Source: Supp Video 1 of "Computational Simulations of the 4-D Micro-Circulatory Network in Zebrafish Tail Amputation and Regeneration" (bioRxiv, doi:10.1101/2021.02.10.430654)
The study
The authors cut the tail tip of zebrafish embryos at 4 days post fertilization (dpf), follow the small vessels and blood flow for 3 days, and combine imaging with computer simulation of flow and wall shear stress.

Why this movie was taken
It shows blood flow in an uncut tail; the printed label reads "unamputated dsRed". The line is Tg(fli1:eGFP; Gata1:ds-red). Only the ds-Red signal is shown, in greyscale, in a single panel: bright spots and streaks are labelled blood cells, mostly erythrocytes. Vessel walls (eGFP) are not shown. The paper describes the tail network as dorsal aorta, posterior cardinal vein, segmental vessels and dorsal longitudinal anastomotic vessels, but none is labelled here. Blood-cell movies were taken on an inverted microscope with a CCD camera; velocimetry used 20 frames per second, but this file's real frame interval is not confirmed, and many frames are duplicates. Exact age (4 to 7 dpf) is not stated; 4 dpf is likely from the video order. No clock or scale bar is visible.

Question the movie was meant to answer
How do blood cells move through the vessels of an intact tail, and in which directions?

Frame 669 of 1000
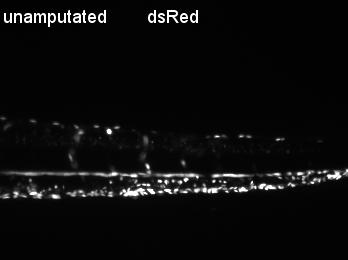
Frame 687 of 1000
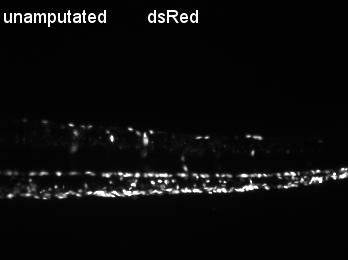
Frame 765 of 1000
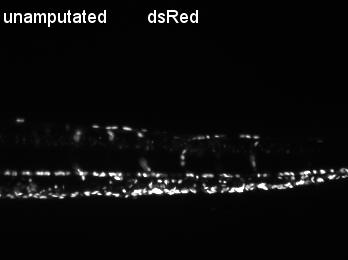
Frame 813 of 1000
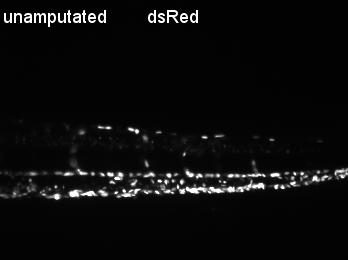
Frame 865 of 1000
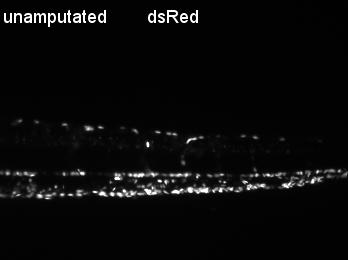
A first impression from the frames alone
Two red cells lodge in turn at the same aortic branch point, with the same tilt. One cell holds here from about 575 to 659, then lifts off and climbs the segment. Another takes the same place from about 705 and stays to the end, through roughly two dozen aortic surges. Aortic cells pass it, and third-vein cells still reach the caudal vein. Two captures at one spot suggest a structural trap, such as a narrow ostium, an endothelial ridge or a sticky patch, rather than chance. Because the first cell left upward, the trap is probably an arterial mouth. The second could instead sit in the venous connection, since passing streaks at 770 and 999 run almost in line with it. A plugged mouth would change how neighbouring arteries share red cells.

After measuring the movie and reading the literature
Blood cells repeatedly stall at one artery's mouth
In one uncut zebrafish tail, three blood cells in turn (two bright, one faint) stopped at the same spot where a small artery probably leaves the aorta; two then climbed the artery and one stayed to the end of the movie, for reasons that this movie cannot show.

First, what could not be tested. Vessel walls are not in this file, so a narrow opening, a sticky patch and weak flow cannot be told apart directly. Nor can it be asked whether the plug stops arterial entry: only two cells climb this path in 1000 frames, and both are released occupants.

What is seen. A busy vein at this position carries blurred cells down across the level of the aorta into the caudal vein. At the same place a second path leaves the dorsal edge of the aorta, and its few cells move up. Source Fig 2 shows arterial and venous segments overlapping like this.

A rod-like cell appears at the foot at 575-581, stays to about 657, creeps about one pixel, then climbs to the dorsal vessel by about 681. A second occupies the same place from about 703-709 to the last frame. Centroids agree within a few tenths of a pixel and tilts within about three degrees; the signal falls back between them. With a surge every 12.4 file frames or so, the holds last about 6.6 and at least 24 surges. A dimmer cell, missed by the first reader, sat there from about 277 to 307 and climbed the same way. So three of three visible occupants stopped, two left upward and one is unresolved.

What goes against a special trap. The dim hold gave a run of 24 frames, within the range of up to 30 at busy mouths. Cells also park elsewhere in this tail: a large one just below the aorta near x118 from about 705-710 to the end, nearly the same interval as the second hold, and others at the tops of segments and in the dorsal vessel. The arterial-mouth reading is well supported; local tightness is only the leading cause, about even odds.

The proposed effect on neighbours is not supported. Counts in busy vessels are similar with the mouth free or occupied, while two sparse vessels vary (x36 from six cells to one; x4 both up and down), on numbers too small to judge.

Of five other movies, three are simulations. The 3 dpa movie has one unchecked candidate; the 1 dpa movie could not be tested.

Figs 1-3 and Fig S1 show no parked cell, and the text passages found do not mention one; Figs 4-6, simulations by caption, and Fig S2 were not opened. Chang et al. already showed that cells nearly plug zebrafish segmental arteries. What is left as new is repeated, long holding at one mouth in one fish. Imaging walls and cells together for many minutes would decide.

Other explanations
(1) Weak driving flow in this artery with a branch of ordinary width, or a general habit of cells to park in slow vessels of this tail: about 30%. For: 2 climbers in 1000 frames; parking elsewhere, one case almost simultaneous with hold 2. Against: rod shape, fixed tilt, and a jump to about 5-6 px per decoded frame after release, though the cell itself may have been the block. (2) Adhesion: about 15%, untested. Against: slow creep and clean release in 2 of 3. (3) Cell in the overlapping venous connection: about 5% for the first two (they left upward), about 10% for the last (same centroid and angle, exit not seen); venous drops continue at 10.5 per 100 frames against 7.1-8.0 when free. (4) Optical or frame artefact: under 2%. (5) Chance coincidence of place: low for 3 of 3 at one spot within a few tenths of a pixel (measured for 2), but not given a p value.

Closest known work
Nearest, opened in part: PMC5747476 (Chang 2017, authors overlap). 4 dpf zebrafish: cells and segmental arteries both about 6 um, cells nearly block the vessel, slow its flow and reduce entry of the next cell; mean transit 0.3 s; strength differs between arteries. Left as new: in one fish, 3 occupants of one aortic mouth, two held for about 6.6 and at least 24 surges; not found in the passages read. PMC10721208 (passages): cell-scale zebrafish model; says occlusion can redistribute flow. Abstracts only: PMC11480766, PMC13351919 (red cells lingering in bifurcations) and PMC6971292 (precapillary sphincters in mouse cortex, analogy).

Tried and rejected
Whole-frame persistence detector: 1711 events, mostly vein and aorta glow, unusable for counting; foot traces and a dorsal strip recover both bright holds. The strip does not list the dim hold among its longest events; it rests on kymograph and frames. Occupied-versus-free climbing cannot be tested (2 climbers, both occupants). Neighbour counts: no consistent change, with exceptions listed. Real time not claimed. Surge period not reliable in the other two real movies.

